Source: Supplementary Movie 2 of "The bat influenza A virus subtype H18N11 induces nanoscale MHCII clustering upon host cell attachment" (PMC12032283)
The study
The bat influenza A virus H18N11 uses the cell-surface protein MHCII as its receptor instead of sialic acid. The authors use single-molecule localisation microscopy to study how virus particles and MHCII behave when they meet at the cell surface.

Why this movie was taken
It is the second of two examples with wild-type MHCII; two others use a mutant MHCII. In this "inverse attachment" set-up, dye-labelled virus particles are fixed to a glass coverslip and live MDCK-II cells stably expressing MHCII fused to the photoconvertible protein mEos3.2 are seeded on top, then imaged by sptPALM at 37 °C. Magenta marks the position of the labelled virus particle. White (colour inferred, not stated) is the rendered MHCII-mEos localisations, pooled over short time bins, so it is a reconstruction and not a direct camera image. Single panel, 18 frames; the printed clock runs from 0 to 127 s, about 7.5 s per frame, although the stated binning is 6 s. Scale bar 1 µm.

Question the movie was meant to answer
How is MHCII distributed over time at the virus position and in the membrane around it?

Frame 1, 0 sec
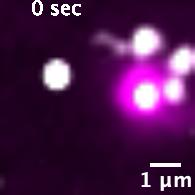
The plasma membrane of a living MDCK-II cell rests here on an H18N11 particle fixed to the glass, so any MHCII that gathers must move through the membrane to the virus. MHCII is a transmembrane αβ heterodimer that normally displays peptides to CD4 T cells. H18 binds it in place of sialic acid, and because one particle carries many haemagglutinins, weak individual contacts could add up to stable attachment if several receptors are engaged. The experiment asks whether MHCII accumulates and stays at the contact or simply passes through.

MHCII is already present at the virus in the first time bin: one dense patch of localisations lies within the particle's signal, slightly off its centre. The virus is probably only about 100 nm across, so its micrometre-wide signal reflects blur and does not outline the contact. MHCII is also concentrated away from the particle, in two patches about 1–2 µm to one side, another beyond its edge and an isolated one nearly 3 µm away, so clustering here does not require this virus. A faint trail beside one patch may record a diffusing molecule. Since only photoconverted molecules are detected, a patch could be a true cluster or a few slow molecules localised repeatedly, and dark membrane need not lack MHCII.

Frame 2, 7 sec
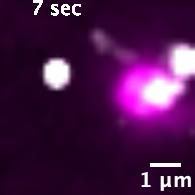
MHCII remains enriched at the virus, but its local arrangement changes within one time bin. The dense patch now lies about 0.4 µm nearer the particle's edge and joins the patch just beyond it, while sparser localisations spread over the other side of the particle's signal. The patch may have drifted with the membrane, or different MHCII molecules may have been sampled; single MHCII molecules are highly mobile on CHO cells, though slower on B cells (PMC3989578), so molecules could probably cross a micrometre or more in this time.

Away from the virus, stability varies. The patch almost 2 µm from the virus-associated one is gone, perhaps through dispersal, internalisation or simply bleaching of a few molecules, whereas its neighbour has grown denser and the isolated patch has not moved. Persistence is therefore not unique to the virus contact. The faint trail reappears along nearly the same path, which makes one passing molecule less likely and suggests several molecules using a shared membrane route or structure.

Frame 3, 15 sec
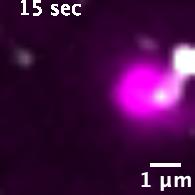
MHCII leaves the virus position. Within about 0.3 µm of the particle's centre, where it was dense at 7 seconds, the localisation signal falls roughly sixfold in one bin. A smaller focus remains, within about 0.2 µm of the patch's previous position and 0.6 µm from the virus centre, with sparser localisations still linking it to the strong patch just beyond the particle's signal. MHCII may be dispersing or being internalised, but bleaching of converted mEos, or fewer new conversions, would look the same. Either way, the early enrichment at the virus was not held for long.

The isolated patch vanishes within one interval, so its persistence was brief; a few immobile molecules bleaching together or leaving the membrane are both plausible. A faint spot about 1.2 µm away is within diffusive reach but cannot be linked to it. The earlier trail is empty, weakening my shared-route idea. A short faint mark appears instead where the dense patch of the first bin was lost, so MHCII may be returning to that membrane. Only the neighbouring patch persists strongly.

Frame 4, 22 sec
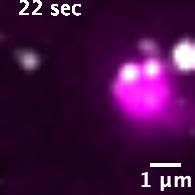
MHCII near the virus is replaced rather than held in one place. The focus and its bridge to the neighbouring patch are gone, leaving only sparse localisations about 0.3 µm away, while two compact foci appear on another side of the virus signal. They lie about 0.9 and 1.3 µm from the lost focus, within diffusive reach, but newly photoconverted molecules already sitting there would look the same. Their compactness suggests that each contains molecules that were slow or confined during this bin.

The foci are about 0.75 µm apart, so both cannot be touching one virus of roughly 100 nm, and each is 0.7–0.8 µm from the centre of its signal. Transient trapping by the virus is possible but not shown; cortical confinement or endocytic pits could also slow MHCII. Sparse localisations do now cover more of the central virus signal.

Away from the virus, the strong neighbouring patch persists with a shift of under 0.2 µm, and two faint spots strengthen near their earlier positions, so local persistence still does not require this virus.

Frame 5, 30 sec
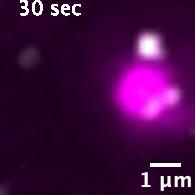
MHCII keeps turning over around the virus, and no cluster has yet lasted at the particle itself. Both compact foci from the last bin are gone, so whatever slowed those molecules did not hold them detectably for another bin. MHCII now forms two weaker, connected patches about 0.7 µm apart on the opposite side, near earlier sparse localisations. The link could be the path of one or a few diffusing molecules, or simply neighbouring molecules pooled together. The centre of the virus signal still has little MHCII.

The strong neighbouring patch, present since the start, disappears within one interval. Its abrupt loss could reflect internalisation, as coated pits last about a minute on average in other cell types (PMC2731173), but dispersal or exhaustion of converted mEos would look alike. Meanwhile MHCII becomes dense again about 1.5 µm from the virus centre, where a faint spot had been strengthening and within about 0.2 µm of the dense patch present at 0 seconds and lost by 7 seconds. A cluster has thus reappeared at a former site. Renewed trapping or recruitment there is more likely than the neighbouring patch moving over 1 µm intact, though fresh photoconversion of molecules that never left would also explain it.

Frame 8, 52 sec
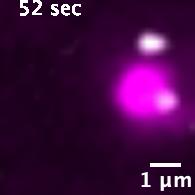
MHCII now persists on one side of the virus instead of being lost from bin to bin. The two linked patches blur into a weak, broad area, regain density as two adjoining lobes, and end as one compact patch. Molecules there probably explore a confined zone a few hundred nanometres wide, with some exchange. I said at 30 seconds that no cluster lasted; this region has now stayed occupied for about 22 seconds, and its patch lies only about 0.2 µm from the focus seen at 15 seconds, so MHCII has come back to membrane it occupied before. Its patch is still about 0.8 µm from the centre of the virus signal, so direct holding by the virus remains unproven unless the channels are offset.

The dense patch about 1.5 µm away fades over two bins, then becomes dense again within about 0.1–0.2 µm. That suggests a membrane site that repeatedly slows MHCII, although mEos blinking or new photoconversion could revive it too. Fading alone is therefore weak evidence for internalisation. In the membrane farther off, only faint spots come and go, and none lasts, as expected for mobile molecules detected briefly.

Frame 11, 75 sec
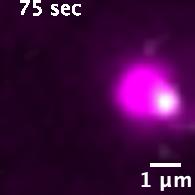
MHCII is increasingly concentrated at one site beside the virus, while the competing site nearby is lost. The compact patch roughly doubles its signal over the first two bins, then loses a little, and its peak stays within about 0.2 µm throughout. The region has now been occupied for about 45 seconds, much longer than one converted mEos usually emits, so the site probably keeps capturing or confining successive MHCII molecules, though blinking of a few immobile ones could contribute.

Multivalent haemagglutinin binding would explain such retention, but a cortical corral or long-lived endocytic structure would too. The patch still lies 0.8–0.9 µm from the virus centre, so virus-holding would require a channel offset or a second, dimmer particle.

The patch on the other side disappears within one bin, and only faint localisations appear near it afterwards, weakening my idea of a site that repeatedly slows MHCII. Farther off, a faint short trail and a faint spot about 2 µm away appear only in the last bin, as expected for mobile MHCII outside the dense patch.

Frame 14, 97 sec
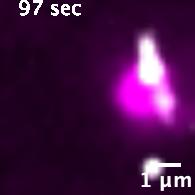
MHCII now gathers most strongly along a second, elongated region beside the virus, so its balance shifts away from the site I followed at 75 seconds. A faint streak grows inward from the weak localisations about 1.5 µm from the virus centre, becomes very dense within one bin, then stays dense as its virus-facing end broadens and its outer part narrows. Because the older patch weakens meanwhile, a uniform rise in mEos photoconversion is not enough; local capture, or a few slow molecules converted there, would fit.

The region is about 1.5 µm long, far too large to be one particle's contact. MHCII may be confined along a cortical corral or membrane fold, with virus binding possible only at its inner end. Its return near the lost patch revives the recurrent-site idea that I weakened at 75 seconds.

The older patch persists in place, making about 67 seconds of occupancy. A compact focus also appears 2.4 µm from the virus, so abrupt clustering still does not require this particle.

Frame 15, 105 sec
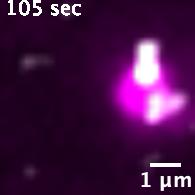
MHCII gathers closer to the virus in this bin than at any time since 7 seconds, because both regions beside it fill in on their virus-facing sides. In the older region the patch opens into two joined limbs and becomes denser: the stronger limb lies about 0.5–0.7 µm from the virus centre, while the weaker reaches out to about 1.2 µm. After about 75 seconds of occupancy, this looks less like molecules pinned at one point than successive MHCII molecules exploring a confined zone about 1 µm wide. A corral that leaks or reshapes would fit, as would fresh sampling of different molecules; one virus contact could hold only a small part of it.

The elongated region remains dense, its inner end broad and within about 0.3 µm of the virus centre, while its outer tip retracts by about 0.2 µm, so it is more than a single-bin burst. By contrast, the compact focus 2.4 µm away is almost gone, and only faint spots and a short trail appear farther off. MHCII now persists better near the virus than away from it, consistent with local retention, but the persistent patch seen elsewhere early on prevents attributing that to binding.

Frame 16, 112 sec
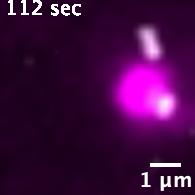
MHCII withdraws from the virus-facing end of the elongated region within one bin, so whatever gathered it there did not hold it durably. What remains is a weaker, tilted band about 1 µm long, with its inner end roughly 1.1 µm from the virus centre instead of about 0.3 µm, and its outer end about 0.35 µm farther out. The confining structure may have shifted or opened, or the inner molecules may have bleached while a few slow or diffusing ones were sampled farther out. Either way, the part best placed for virus binding was the part lost.

The older zone behaves differently. Its two limbs give way to one compact patch lying between them, about 0.8 µm from the virus centre, with sparse localisations reaching inward. After some 82 seconds of occupancy, this supports MHCII exploring a confined zone around a recurrent centre. My 105-second statement that MHCII persists better near the virus now rests mainly on this site. Farther away, the faint spots and trail nearly vanish, consistent with mobile MHCII or bleaching.

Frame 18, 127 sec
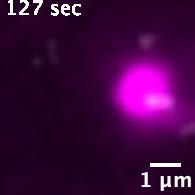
MHCII still occupies the older zone beside the virus, now less densely and closer to the particle. Its compact patch thins within one bin as its peak shifts about 0.5 µm inward, to roughly 0.3 µm from the virus centre, then regains some density as a band about 0.8 µm long, peaking about 0.4 µm from the centre. That makes roughly 97 seconds of occupancy, but the shift weakens my 112-second idea of a recurrent centre. Successive MHCII molecules exploring a leaky or moving confined zone fit better than one fixed cluster; sampling of different molecules could add to the shift.

The other region first contracts to a focus about 1.5 µm from the virus, then almost empties, through dispersal, internalisation or mEos bleaching. Only faint spots and short trails appear farther away, as expected for mobile MHCII.

Over the movie, MHCII lingers longest near the virus and returns to sites it had left, yet forms no lasting dense cluster at the particle's centre. Local, dynamic retention is plausible; direct virus binding remains unproven.

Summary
H18N11 fixed to glass touches the underside of a living MDCK-II cell, where MHCII must move through the membrane to reach it. H18 uses MHCII as its receptor, so several weak contacts could in principle retain receptors. MHCII starts in several dense patches, one about 0.1 µm from the virus centre and others up to 3 µm away (0 s). These turn over within bins to tens of seconds: the virus position has largely emptied by 15 s, the isolated patch is gone by 15 s, and the strong neighbour by 30 s. From about 30 to 127 s, MHCII occupies a zone 0.3–0.9 µm from the virus centre, compacting, splitting into limbs (105 s) and ending as a band. A second region becomes dense at 90–105 s, reaching within about 0.3 µm of the centre, then almost empties. Clusters also reappear where earlier ones were lost. Confinement with exchange of molecules fits best, probably through the cortex, membrane shape, virus binding or a mixture. mEos blinking, bleaching and new conversion mimic some of this turnover.

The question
The movie answers this partly. MHCII is unevenly distributed and changes from bin to bin, both at the virus and around it. MHCII is dense close to the virus centre at 0–7 s and comes near it again at 105 s, but two foci flank it at 22 s, and the longest-lived zone sits to one side (52, 105 and 127 s). Dense patches away from the virus are common early; by 127 s only faint spots remain there. This supports longer occupancy near the virus and recurrent visits to it, but not steady accumulation at the particle's centre. Early patches elsewhere, one virus signal, its blur and possible channel offset leave direct binding unproven; many particles, particle-free membrane and mutant MHCII must be compared.

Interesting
MHCII returns to one site about 1.6 µm from the virus: dense at 0 s, nearly empty at 7 s, dense again at 30 and 52 s, nearly empty at 60–67 s, then part of the elongated region from 90 s and faint by 127 s. A lasting cortical or endocytic site could capture successive molecules. I am fairly sure of the recurrence, not its cause; image actin and clathrin together with MHCII, and correct for blinking.

MHCII at 105 s forms a region about 1.5 µm long whose virus-facing end empties by 112 s. This could be a membrane fold or a reshaping corral. The shape is clear, its cause uncertain; single tracks, a membrane dye and mild actin disruption would test it.

Mutant MHCII also visits the virus in the companion movies: beside it at 0–15 s and on it at 105–127 s in one, beside it at 105–120 s in the other. The other wild-type example keeps a dense patch partly over the virus until about 45 s, then little. Presence near the virus therefore does not separate the two forms by eye. Wild-type visits may last longer, but two examples each cannot show it; dwell times over many particles would.

